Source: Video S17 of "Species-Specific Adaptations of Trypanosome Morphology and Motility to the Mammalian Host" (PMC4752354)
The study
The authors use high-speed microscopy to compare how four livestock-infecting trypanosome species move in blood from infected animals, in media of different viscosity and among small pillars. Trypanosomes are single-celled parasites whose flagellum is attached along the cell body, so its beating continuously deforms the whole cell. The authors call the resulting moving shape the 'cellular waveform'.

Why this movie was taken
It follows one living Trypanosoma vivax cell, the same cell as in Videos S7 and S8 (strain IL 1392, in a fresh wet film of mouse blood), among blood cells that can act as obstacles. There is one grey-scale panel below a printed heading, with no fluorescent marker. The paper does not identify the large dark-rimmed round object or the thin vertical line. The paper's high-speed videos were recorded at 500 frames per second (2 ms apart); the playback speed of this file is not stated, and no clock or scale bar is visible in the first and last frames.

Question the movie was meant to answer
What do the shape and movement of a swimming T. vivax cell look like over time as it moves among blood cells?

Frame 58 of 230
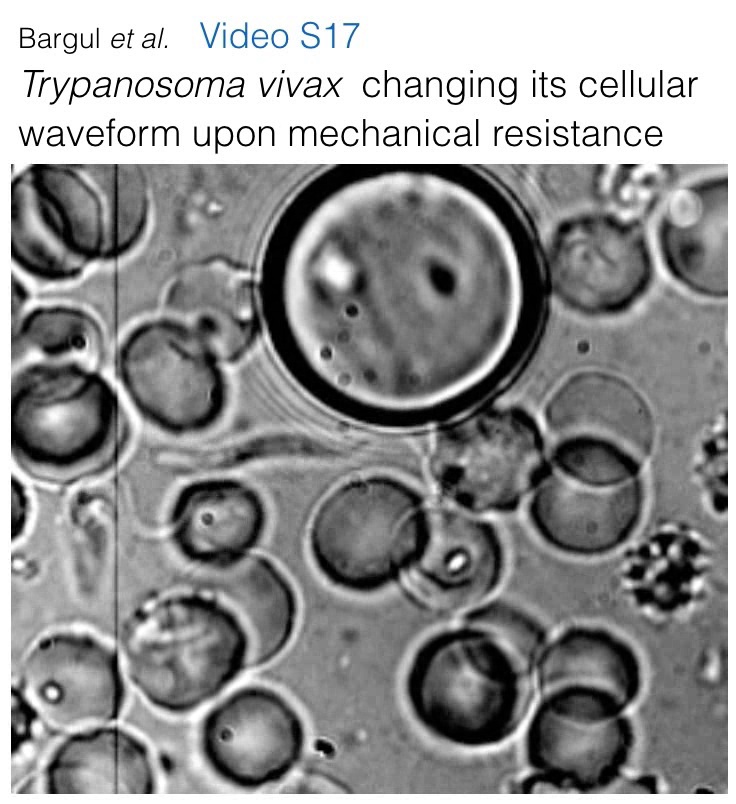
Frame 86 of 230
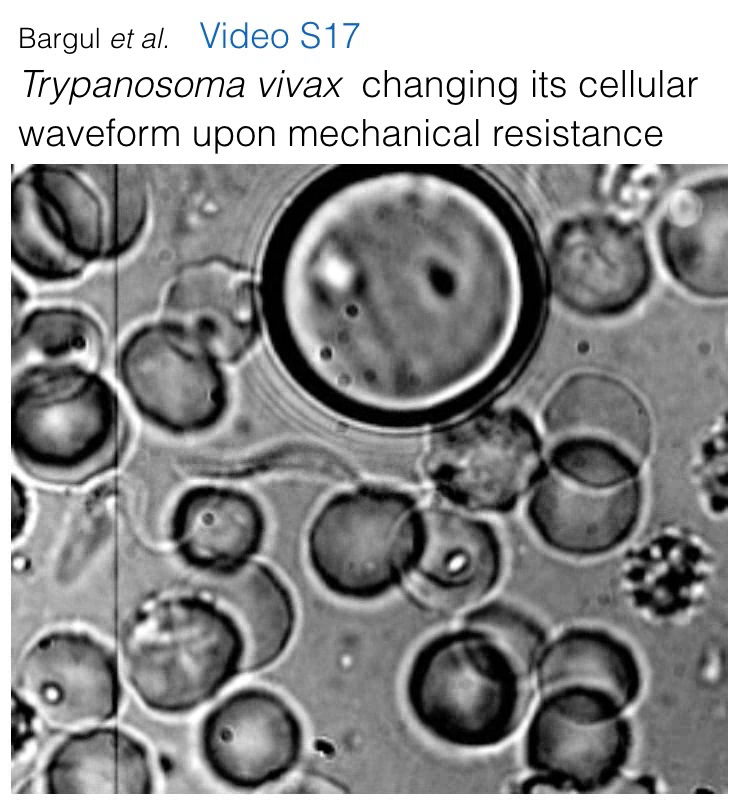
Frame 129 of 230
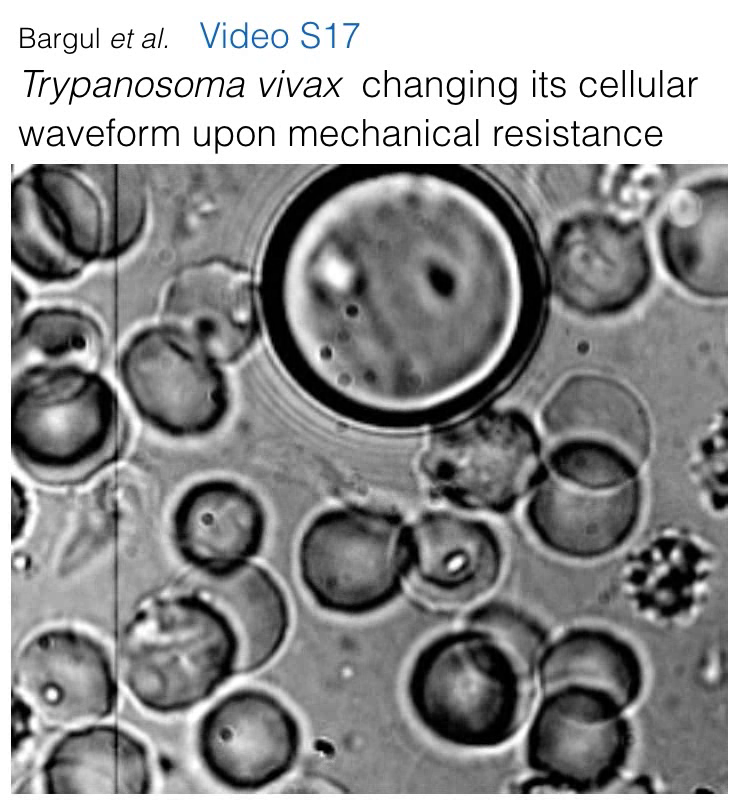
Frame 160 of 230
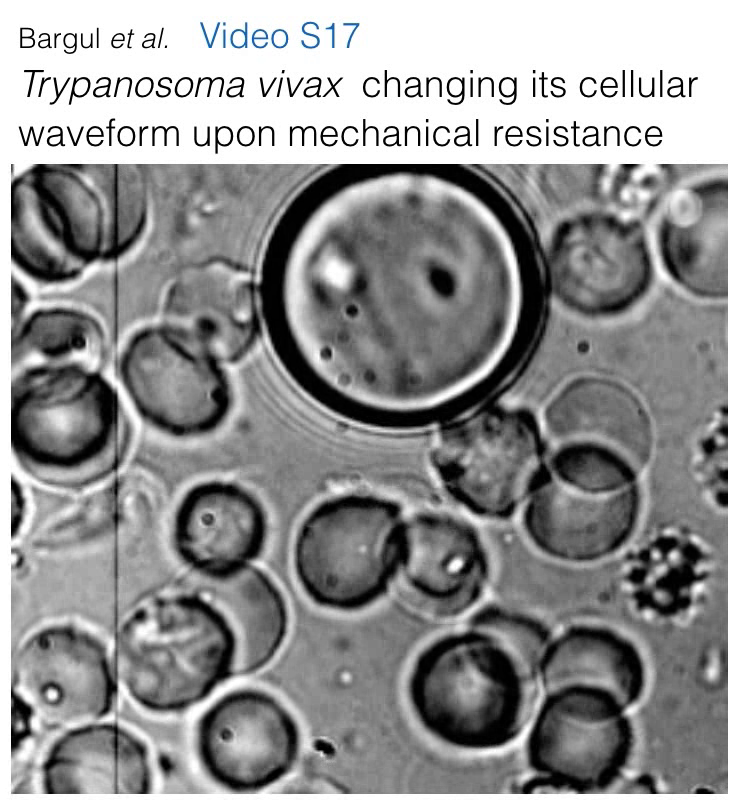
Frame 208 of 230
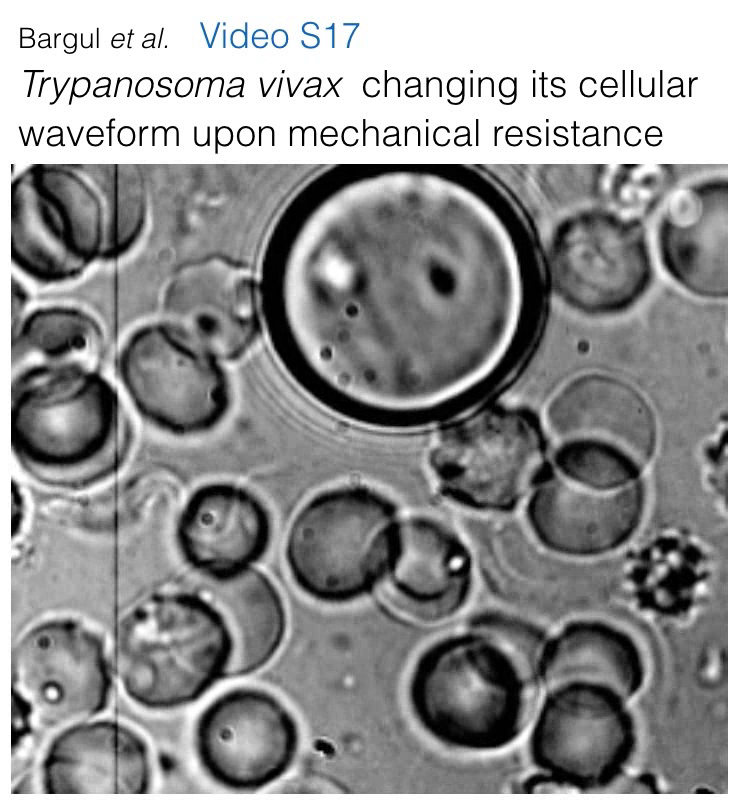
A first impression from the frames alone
The second trypanosome is not simply anchored: it turns, and its flagellum comes to cross the small red cell. Seen: in frames 1-66 the faint body stands nearly upright and its thread stops at the edge of the small red cell. By frames 154-208 the body lies oblique to nearly flat and closer to that cell. Fine lines now cross the cell's disc, and a moving thread projects beyond it into the vacated channel (clearest in frames 178, 202 and 208). The main parasite's rear is visible far off on the middle cell at frame 172, so the thread is not its tail. This corrects the notes, which said the thread ends at the cell and the parasite never leaves. Inference: the second cell may be creeping over or under the red cell, or sliding its flagellum along the red-cell membrane, perhaps once the first parasite had left the channel. Known: T. vivax can attach to red cells by its flagellum.

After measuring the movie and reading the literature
Second trypanosome's beating flagellum passes across a red cell
One background parasite swings its body through roughly a right angle while its beating flagellum, which already overlapped a small red blood cell near the start, reaches further across and beyond that cell for some hundreds of milliseconds and is later no longer seen there.

Two checks limit this finding. First, the claim that the thread stops at the red cell's edge early on is wrong. When images are centred on the red cell and a running median removed, the thread already overlaps its upper-left part in frames 38-64. Second, whether the flagellum lies above or below the red cell, or sticks to it, cannot be tested with one focal plane and no label.

What survives concerns one parasite, one red cell and one recording. The parasite's body is nearly upright for 76 frames and lies flat by frame 206, with a partial swing back near frame 125. Its rear moves about 8 micrometres and its front little, so it pivots (hand-picked points; automatic segmentation failed). The flagellum also reaches further. From about frame 104 it crosses the disc centre, and from about frame 122 it protrudes past the far rim, where four sweeps are visible. Both changes begin before frame 142 and while the first parasite still occupies the channel, so its departure is not a likely trigger. Earlier protrusion could be hidden behind that parasite.

The flagellum keeps beating. Its sweeps recur every 21-28 frames, about 22-32 per second, overlapping the 28-29 Hz the paper reports for this strain, although the tip autocorrelation alone is weak. Simple intensity change inside the disc gave no support for a late onset.

Video S8 is the same recording and runs on; S17 frame 46 matches S8 frame 1. In S8 the far-rim sector shows ten sweeps in frames 70-250, three ambiguous ones in 250-420 and none in 420-580, against two, none and none in a control sector. A loop and thread appear in the open channel (S8 261-381), and a line later crosses the next red cell (661-703). That the last thread belongs to the same parasite is inferred.

The best account is an active swimmer probing past an obstacle in a thin film. The red cell is itself moved at about the beat period. That shows mechanical coupling and does not separate pushing from brief sticking. So lasting anchoring is unlikely, but weak adhesion stays open.

The opened figures and passages of the source paper do not report this second cell. Probing around, and displacement of, red cells by trypanosomes is already published, as is flagellar adhesion of fixed T. vivax to sheep red cells. This is a minor further example.

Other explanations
1. Brief adhesion to, or sliding along, the red-cell membrane (about 12%). For: T. vivax adheres to sheep red cells mainly by the free flagellum, and this red cell is moved at about the beat period. Against: the distal thread sweeps widely outside the rim and is absent in S8 420-580.
2. The flagellum lay across the cell all along and only its visible length changed through focus, rotation or the dark rim. Partly TRUE: it overlaps the disc by frame 38. Focus may contribute to the rest (about 30% as a contributor); against it as the whole story, the body itself swings by about 90 deg.
3. Membrane folds or fixed disc features (under 3%): a small fixed bright patch exists, but the line moves and continues beyond the rim.
4. Tail of the first parasite (under 2%): that cell's rear is on the middle red cell by frames 154-172, and sweeps continue in S8 afterwards.
5. The first parasite leaving the channel as trigger: unlikely; turning begins near frame 77-90 and the disc centre is crossed near 104, while it is still in the channel. n = 1, cause untestable.

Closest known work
Nearest: PMC3499580 (opened, passages read): T. brucei bends around red-cell-sized obstacles, rotates so that the flagellum probes in all directions, and readily displaces red cells without deforming them. Same mechanism, including the nudged red cell; different species.
PMC4752354 (source, passages read): same strain and recording; beating continues against red cells in other cells.
PMC4884851 (opened, passages read): fixed T. vivax adhering to sheep red cells mainly by the free flagellum; same parts, but static and adhesive.
PMC6759355 (opened, passages read): T. carassii anchored to red cells by the posterior end; opposite end.
PMC12136433: not opened.
Left as new: only this one unremarked live example in T. vivax.

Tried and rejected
Automatic body axis: contours leaked to debris and the vertical line. Mean frame difference and residual spread in the disc: equally high or higher early, so no evidence for a late onset. Automatic tip track before frame 147 and entry track after about 125: jump to the rim or window edge. My earlier statement that no line overlaps the disc at frames 34-60: withdrawn after a check. S8 as an independent repeat: rejected, because S8 frame 1 matches S17 frame 46 with near-unit slope.

